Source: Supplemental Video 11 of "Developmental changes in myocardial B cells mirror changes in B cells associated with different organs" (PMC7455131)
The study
The authors compare B cells from the heart, blood, spleen, liver and lung of healthy mice, from embryo to adult, using flow cytometry, tissue sections, intravital microscopy and single-cell RNA sequencing.

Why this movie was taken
It is one of three intravital two-photon movies of the lung of adult, uninjured CD19-tdTomato reporter mice, in which CD19-expressing B cells carry tdTomato. B cells are displayed in green and blood vessels in red, filled by an intravenous tracer (fluorescent dextran in the legend, 655-nm Q-dots in the methods). The legend calls blue DAPI; the methods do not describe DAPI for live imaging. Single panel, a 3D view of a z-stack (methods: 21 planes, 2.5 µm each, 220–240 µm across; 15 video-rate frames averaged per plane to match the ventilator and limit motion artifacts). 31 frames; the printed clock runs from 0 to 10 min 13 s, about 20 s per frame. Scale bar 30 µm.

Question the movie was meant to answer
Where are B cells relative to the blood vessels of the living lung, and how do they move, if at all, over time?

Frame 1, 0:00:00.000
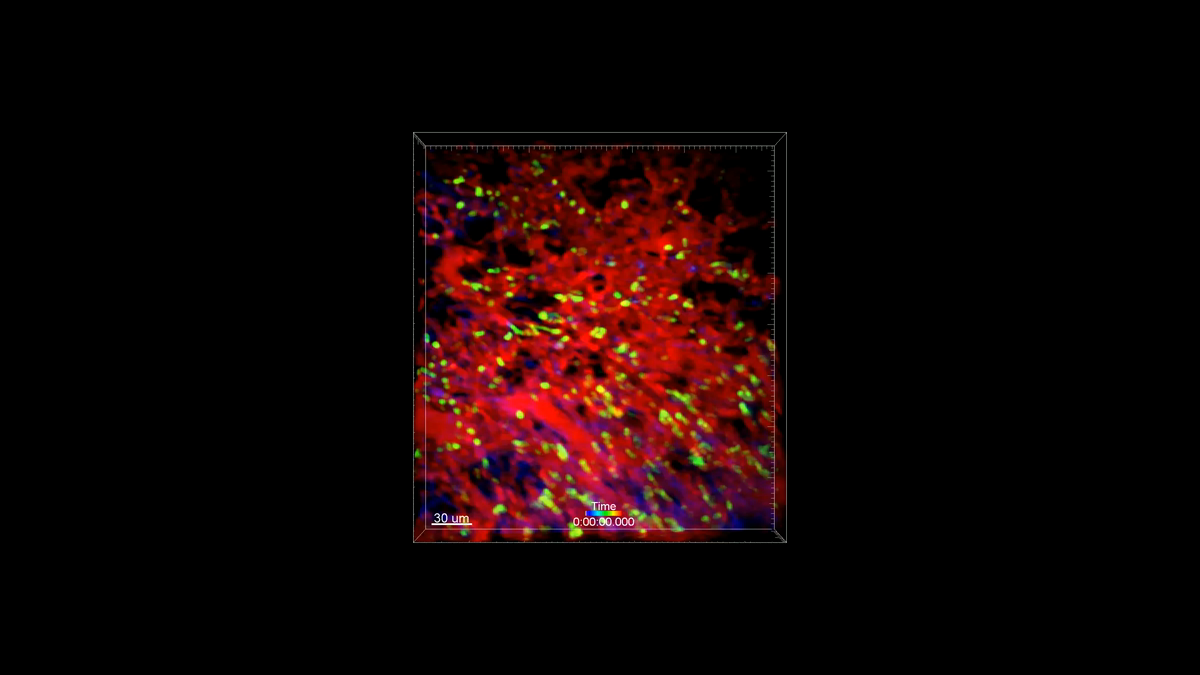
The lung of this living, ventilated mouse holds a large population of B cells spread through its blood-filled microcirculation; well over a hundred tdTomato-positive cells are visible in this small volume. The intravenous tracer fills a dense capillary meshwork wrapped around unlabelled gaps, most likely alveolar air spaces, and a broader vessel, about 15 µm across and widening toward 25 µm at one end, runs obliquely through it. Gas exchange depends on this thin, highly branched bed. Its capillaries are often narrower than a leukocyte: in mouse lung they measure under 5 µm, and neutrophils deform and slow to pass them (PMC12126238), forming a marginated pool that exchanges with flowing blood. B cells may meet the same constraint.

Most B cells are compact, several micrometres across, and lie singly along the capillary meshwork. A few form tight clusters, and some beside an air space look drawn out, perhaps squeezed along a capillary, though cells in a row or movement during averaging could look similar. Many overlap the tracer, which fits an intravascular position, but in a 3D projection a cell above or below a vessel would overlap too. The third signal's identity is uncertain: nuclei if DAPI was given, possibly collagen otherwise.

One time point cannot separate arrested, crawling and flowing cells. The next ten minutes test which B cells hold their place against blood flow.

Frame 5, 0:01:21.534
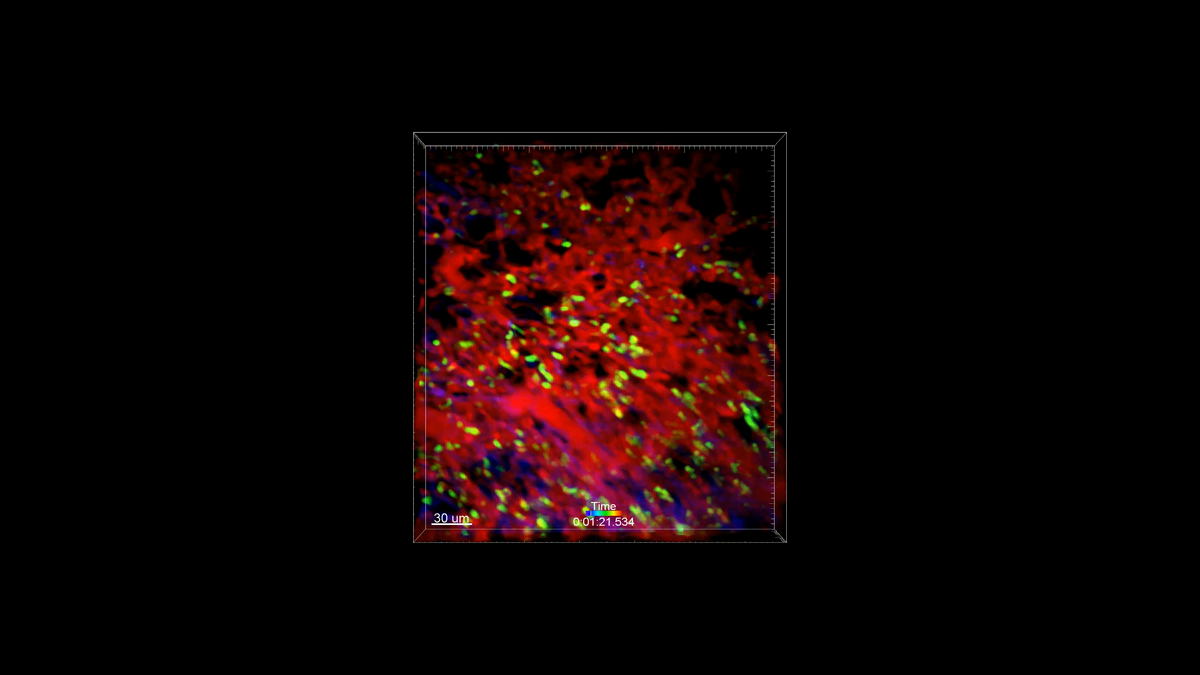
Most B cells are passing through the lung capillaries in stops and starts, while a minority stay lodged for a minute or more. The capillary meshwork and air spaces keep their shape, yet many B cells vanish or appear elsewhere within a single 20 s interval, so cell traffic rather than tissue motion explains the turnover. Among the holdouts, an elongated cell and two others near the small round gap stay within a few micrometres for the full 81 s. Another lodges at an air-space margin by about 40 s and is still there.

The drawn-out cells beside the larger air space mostly disperse within 20 s, so they were probably in transit; one thin streak persists. Narrow capillary segments could stall cells until pressure frees them, or adhesion could hold them; these frames cannot distinguish the two. Identical-looking cells cannot be tracked reliably across 20 s gaps, and fast-flowing cells would blur out during averaging, so the visible population probably favours paused or slow cells.

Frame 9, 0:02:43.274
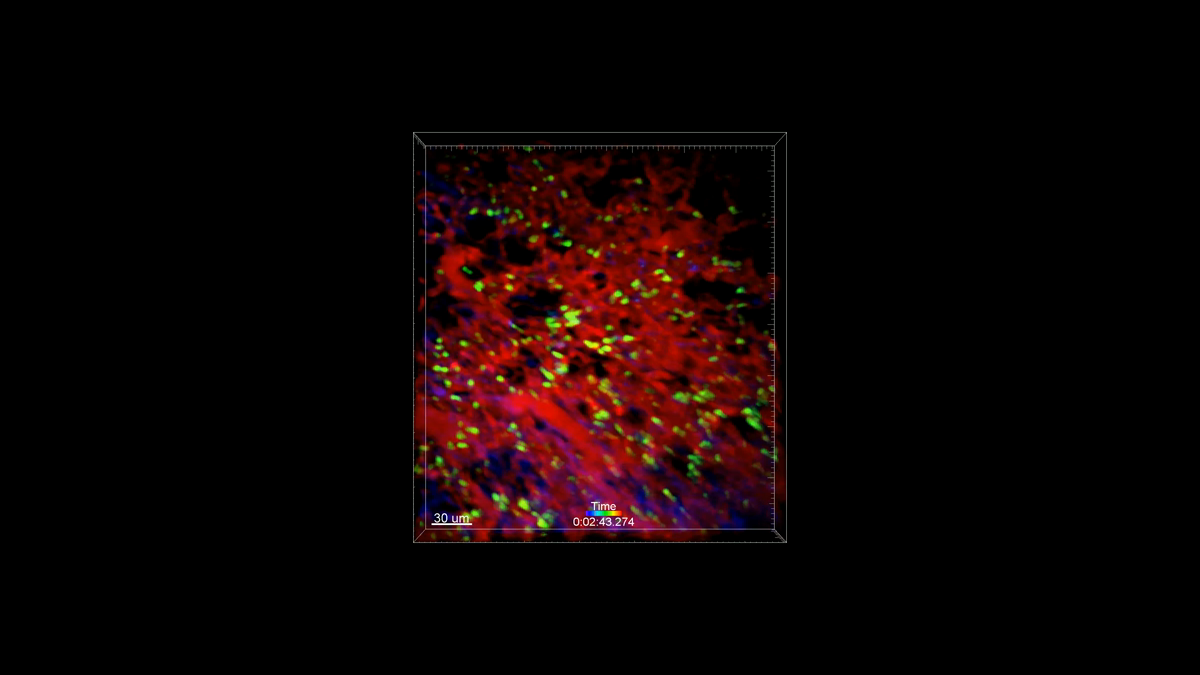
B cells keep cycling through the lung capillaries, but they stop repeatedly at certain sites, so the local microvasculature probably helps decide where they pause. At least two capillary sites hold a B cell at 1:21, stand empty at 1:41 and 2:02, and are occupied again at 2:23. Below a central air space, one cell holds its place while others collect around it, forming a tight group by 2:23 that rearranges but remains 20 s later. Cells also line up in a short row above the air spaces from about 2:02. A narrow or slow-flowing segment blocked by a lodged cell could cause such queues, as could local adhesion; projected overlap may exaggerate the grouping.

Long stops can end abruptly: the elongated cell near the small round gap, in place since the start, is gone by 2:02. A neighbour beside that gap holds, as do the cell at the air-space margin, now drawn into a rod next to the broad vessel, and a compact cell between rod and vessel.

One B cell appears at 2:23 as a short rod in a tracer-poor gap wrapped by a curved vessel and is still there at 2:43. The broad vessel shows almost no lasting B cells, consistent with flow too fast to register.

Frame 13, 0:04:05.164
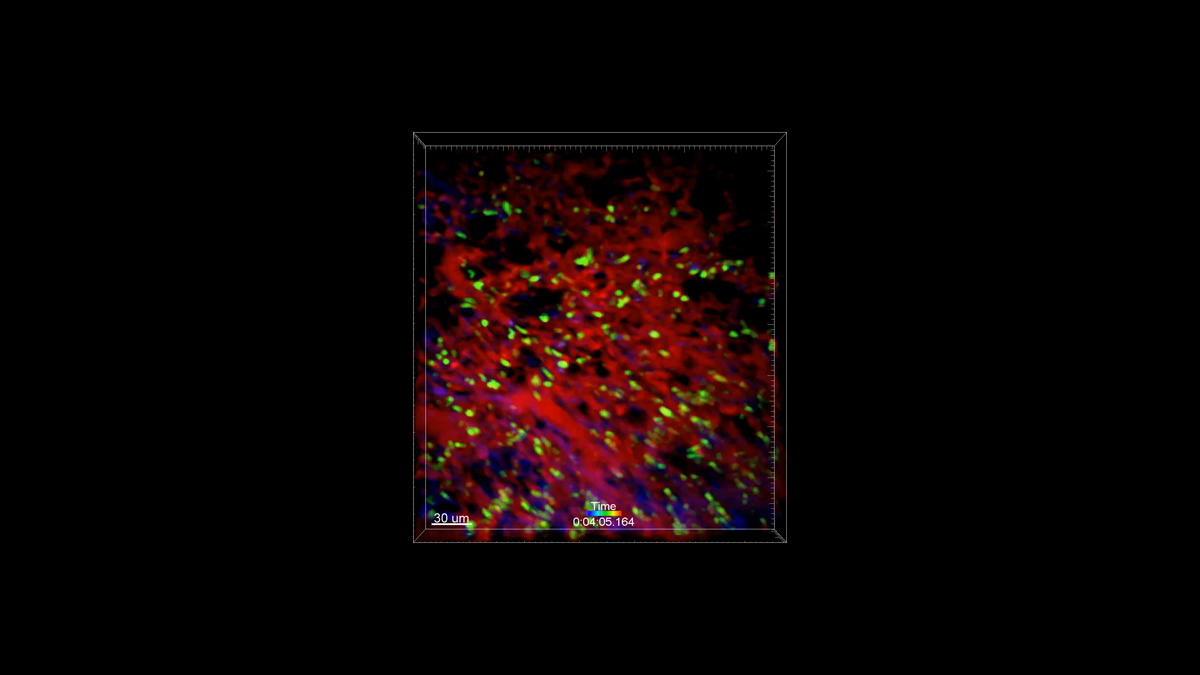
B cell pile-ups in the lung capillaries prove temporary: the tight group below the central air space thins to a few cells by 3:24 and to about one by 4:05, while another gathers above and beyond that space by 3:44 and is still there 20 s later. Pausing thus shifts between capillary segments, as expected if blockages form and clear or local flow changes, although brief adhesion would also fit.

The longer-lodged minority persists: the rod-shaped cell next to the broad vessel, the compact cell below it and a neighbour above it hold for these 82 s. The thin streak beside the larger air space also remains, though it has shifted by about 5 µm at 4:05. The rod and its upper neighbour lie parallel to nearby capillaries, which suggests confinement within them.

One B cell behaves differently. In the tracer-poor gap inside a curved vessel it bends from a rod into a hook between about 3:03 and 3:44 and advances 4–5 µm across the gap from 2:43 to 4:05, roughly 3–4 µm per minute, while the vessel stays put. Slow progress with changing shape suggests crawling, although flow or breathing could deform an attached cell. It could be extravascular, or plugging a capillary and excluding tracer; this projection cannot tell.

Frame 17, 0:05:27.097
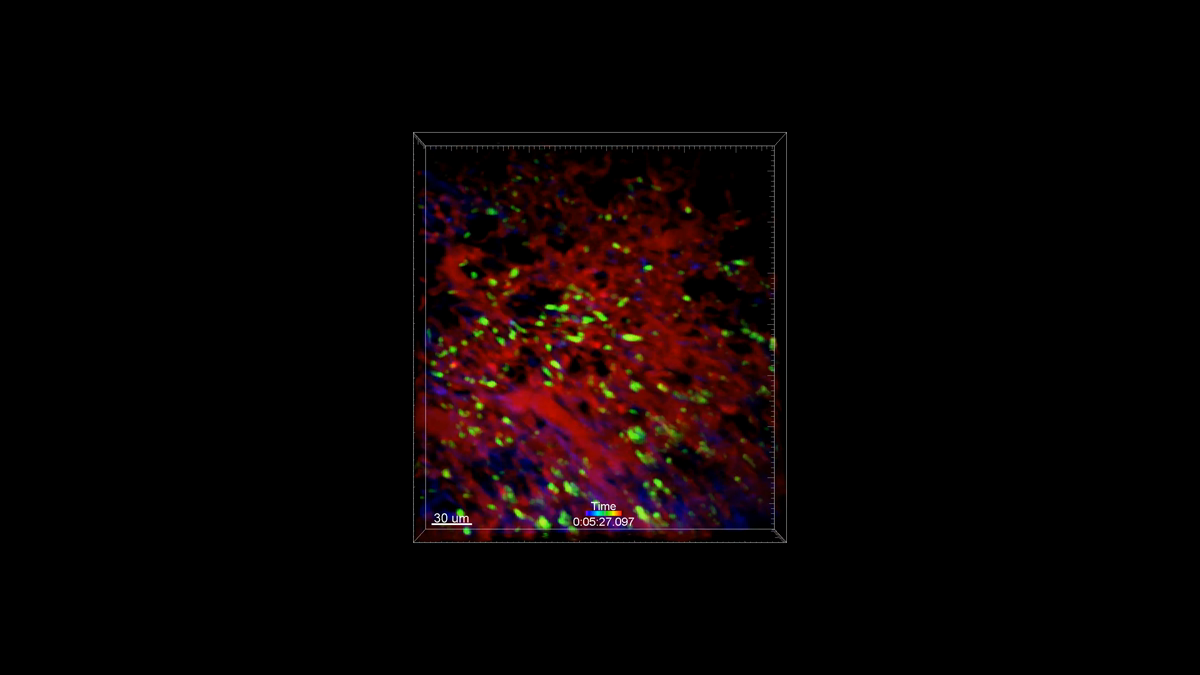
B cells keep stalling in new capillary segments, while the segments they blocked earlier reopen. The group beyond the central air space shrinks by 4:25 and is gone by 4:46, while B cells accumulate along the near side of that space from 4:46 to 5:27. A cluster beside the broad vessel at 4:46 disperses within 20 s. Another, farther from the vessel, is prominent at 5:06 and is a compact group about 12–15 µm wide at 5:27. The stable capillary mesh argues against tissue motion, and local plugging or shifting flow is the likeliest cause.

Several new arrivals are stretched, including one 12–15 µm long that holds from 5:06 to 5:27, as expected for cells squeezed into narrow capillaries. It sits where the earlier group was centred, so this stopping site has been refilled.

The rod next to the broad vessel, the compact cell below it and the thin streak still hold. The neighbour above the rod dims and has left its exact site by 5:06; the slender profile at 5:27 lies about 5 µm away, so it may be a different cell.

The hooked cell's gap holds a compact profile at 4:46, looks empty at 5:06 while a second B cell brightens at the gap's vessel edge, and holds a compact profile again at 5:27. The cell may have slipped out of view and returned, or been replaced.

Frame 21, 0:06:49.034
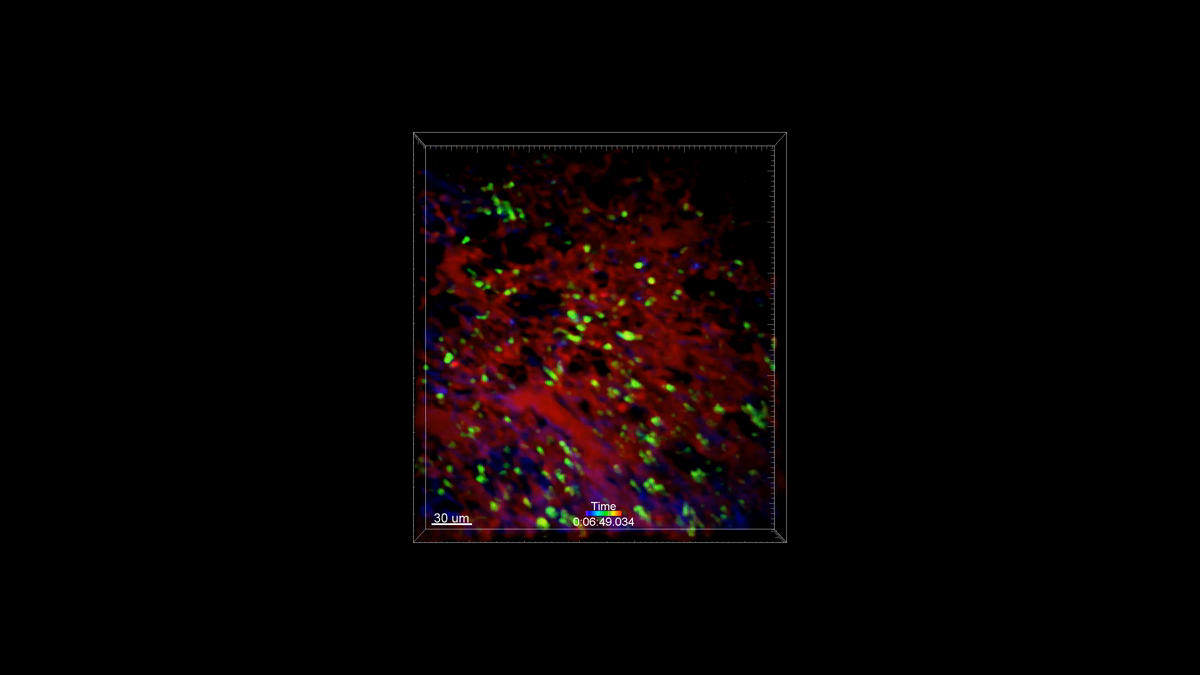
The B cells now split more clearly into a fast-turning majority and a few cells that resist being carried off. The stretched arrival first seen at 5:06 has stayed within a few micrometres for over 100 s. The rod next to the broad vessel and the compact cell below it also hold, as does an arched cell below the larger air space. The thin streak beside that air space, by contrast, is gone from 5:47 to 6:49, ending a stop of more than five minutes. A wedge-shaped profile beside the rod lasts only one time point at 5:47. Neighbouring cells therefore differ in retention, from tighter capillary fit, local flow or adhesion.

Not every pile-up clears quickly. The compact group from 5:27 spreads into several cells by 5:47, and that stretch becomes more crowded up to 6:28, with rearrangement, before thinning abruptly by 6:49. By then, B cells have gathered beside a distant air space and at the tissue's opposite side, both about 20–30 µm across, consistent with shifting capillary blockage or flow.

The hooked cell's gap stays occupied, compact through 6:28 and drawn out to about 10 µm at 6:49, perhaps one cell changing shape. The broad vessel still retains almost none.

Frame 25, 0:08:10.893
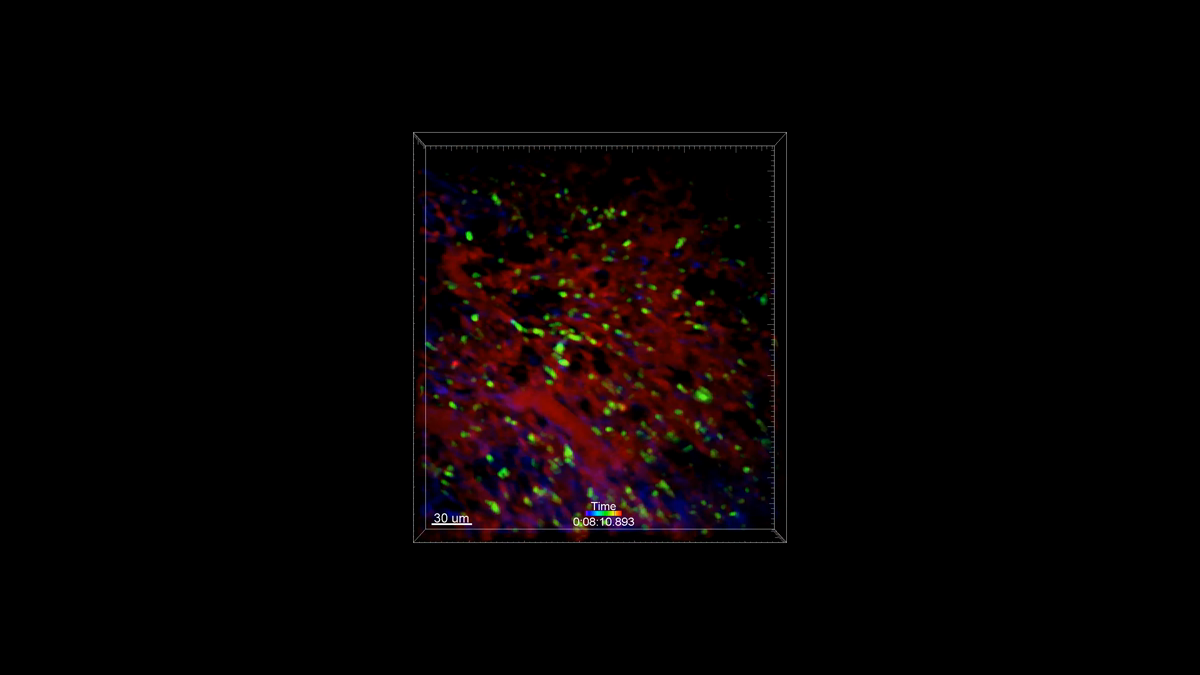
Lodging in the lung capillaries proves reversible even for a long-held B cell. The stretched cell that arrived at 5:06 gives way at 7:09 to a shorter profile crowded by neighbours; similar profiles remain at 7:30, but only faint signal is left at 7:50 and a small profile at 8:10. After about two minutes or slightly more it has probably been released, although reshaping or a move in depth is possible. The arched cell, the rod next to the broad vessel and the compact cell below it hold on, so retention times vary widely.

The two peripheral pile-ups shrink by half or more within 20 s, by 7:09, and are largely gone by 8:10, while a curved chain of B cells appears at 7:09 above the rod. By 7:50 the chain has reduced mainly to one compact profile, which stays at 8:10 as another reappears below it. A short profile returns to the streak's old site beside the larger air space from 7:09, and at 8:10 it lengthens into a line of stretched B cells reaching toward the arched cell, parallel to the capillaries, as expected if cells stall in series along narrow paths.

The hooked cell's gap holds a compact profile again from 7:09, which now stays within about 1 µm: its earlier advance has stopped.

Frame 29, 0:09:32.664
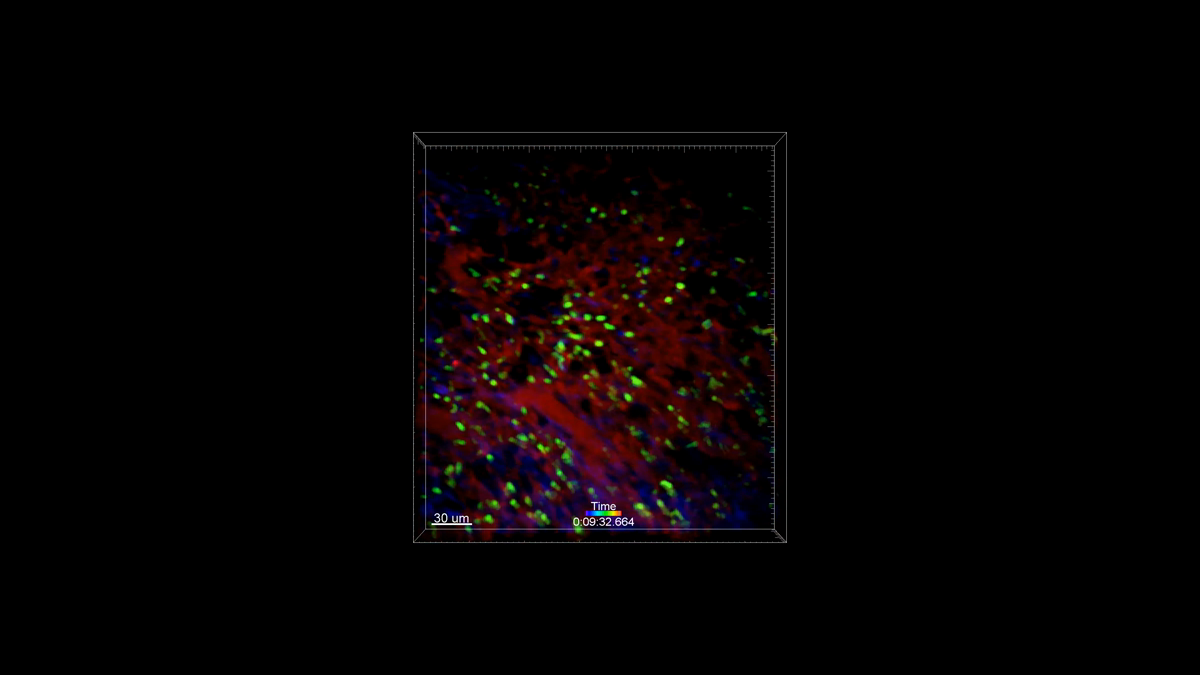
B cell jams keep forming and breaking in the lung capillaries, and clearing can be faster than build-up. On the far side of the broad vessel, beyond a small round air space, B cells collect by 8:31 into a crowded stretch about 25 µm across at 8:51, and most have gone by 9:12. The loss of many cells within one 20 s interval suggests a reopened path or a local surge in flow, rather than each cell crawling away. By 9:32 other B cells gather across the vessel.

The stretched line beside the larger air space breaks up by 8:31, yet the arched cell, the rod next to the broad vessel and the compact cell below it hold throughout. A separate row above the air spaces is prominent at 8:51 and still there, more spaced out, at 9:32. Lodged and passing cells thus share neighbouring segments, so retention is probably set cell by cell or capillary by capillary.

A B cell profile also persists beside the broad vessel, though its changing outline could hide replacement. In the hooked cell's gap a second compact B cell appears at 8:31 for one time point; from 8:51 to 9:32 a single profile is drawn out to 10–12 µm. At least two B cells can therefore occupy this gap, so its occupant cannot be assumed to be one cell.

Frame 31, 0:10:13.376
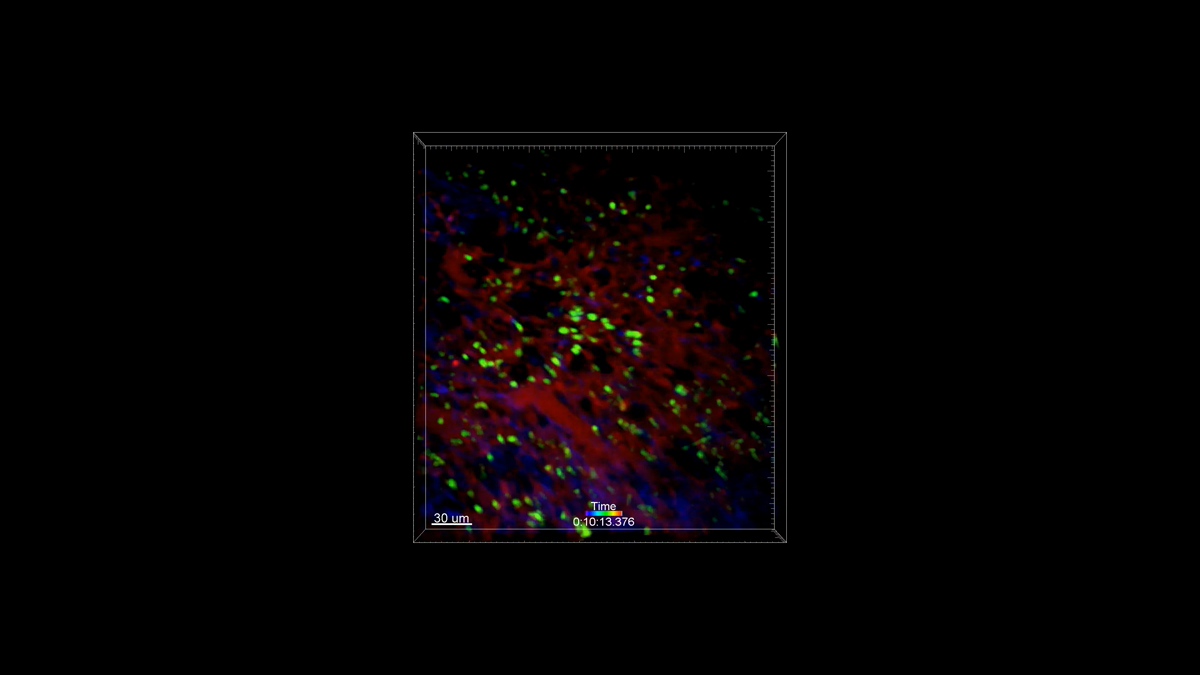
B cells end the recording as they began, stalling and moving on within the lung capillaries. The row above the air spaces stays occupied, and one end packs into a tight group by 9:53 that remains at 10:13, as expected if a slow segment collects arrivals. The crowd across the broad vessel thins, while a dense patch nearer the tissue margin largely clears between 9:53 and 10:13. Over that same 20 s, B cells collect beside the small air spaces, so jams can build as fast as they clear.

The rod next to the broad vessel has now held its site since 0:40 and the compact cell below it since 0:00, more than nine and ten minutes, and the arched cell also remains. Long lodging thus persists amid rapid turnover; adhesion and mechanical trapping remain unresolved.

The hooked cell's gap holds a shrunken, fainter profile at 9:53 and is empty at 10:13. The compact B cell over the curved vessel about 14 µm away is not simply that cell moved, since a profile was already there at 9:53 beside the shrinking one. The gap's occupant has probably left or sunk out of view.

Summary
The lung's narrow, highly branched capillary bed holds many B cells, and most seem to pass through in stops and starts. After chance overlap is allowed for, about two fifths of detected B cells stay within 3 µm from one 20 s time point to the next, about a quarter over 80 s and roughly a tenth to a sixth over five minutes, while the vessels and air spaces keep their shape. B cells also gathered in temporary groups: below a central air space at 2:23–2:43, beyond that space at 3:44–4:05, in a stretch that stayed crowded from 5:06 to 6:28, and in a crowd at 8:51 that had largely cleared by 9:12. New groups were still forming at 10:13. Capillary plugging and reopening, or shifting local flow, would explain this, but flow was not measured.

A minority lodged for minutes. A compact cell next to the broad vessel held its site from 0:00 to 10:13 and a rod-shaped cell beside it from 0:40 to 10:13. A streak beside the larger air space lasted until 5:27, was gone from 5:47 to 6:49, and its site was refilled later. A stretched cell arriving at 5:06 lodged for about two minutes and had probably left by 7:50. Mechanical trapping and adhesion remain unresolved.

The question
The movie answers partly. B cells mostly overlap or align with the microvasculature and are scarcer over the broad vessel's core than elsewhere, where flow is probably too fast to register them. This favours an intravascular position, but a projection cannot prove it for each cell. The B cell in the tracer-poor gap (from 2:23) leaves an extravascular location open.

Movement is mixed: rapid turnover at 20 s intervals, transient groups and a few long-held cells. Sustained slow movement is rare but not absent: the cell in the tracer-poor gap advanced about 7 µm in 102 s (2:23–4:05), changing from rod to hook, which suggests crawling. Its identity after the gap looked empty at 5:06 is uncertain. Identities across 20 s gaps are uncertain in general, and fast cells would be missed, so neither flow speeds nor the true arrested fraction can be read. A companion lung movie sampled every 0.4 s (Supplemental Video 13) also shows many B cells holding place for its 19 s, which supports true pausing in that region.

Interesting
1. B cells return to particular stopping sites. Sites left empty for two time points were reoccupied in about 7–10% of later frames, against 2–3% for nearby spots with similar tracer signal. The stretched cell's site was held from 0:20 to 3:24, refilled by 5:06, and occupied again by 10:13. Narrow or adhesive segments could cause this; confidence is moderate, since a cell dipping out of view and returning would also count. Faster single-plane imaging, measured capillary widths and integrin blockade would test it.

2. The vascular tracer signal falls by about 73% over ten minutes, most toward the upper tissue margin, while air spaces stay dark. The mean B cell and third signals fall too, by about 56% and 38%, so bleaching, focal change or poorer light penetration probably contributes; tracer clearance or reduced perfusion could add to it. No gross leak is evident. Reinjecting tracer and measuring red-cell velocity would help, and would show whether failing flow prolongs stalling.

3. A compact tracer spot toward the left tissue edge stays put from 0:00 to 10:13 and increasingly stands out as plasma signal falls. It could be a phagocyte that took up tracer, or a trapped aggregate; confidence in its persistence is high, in its identity low. Co-labelling monocytes, neutrophils and macrophages would distinguish these.

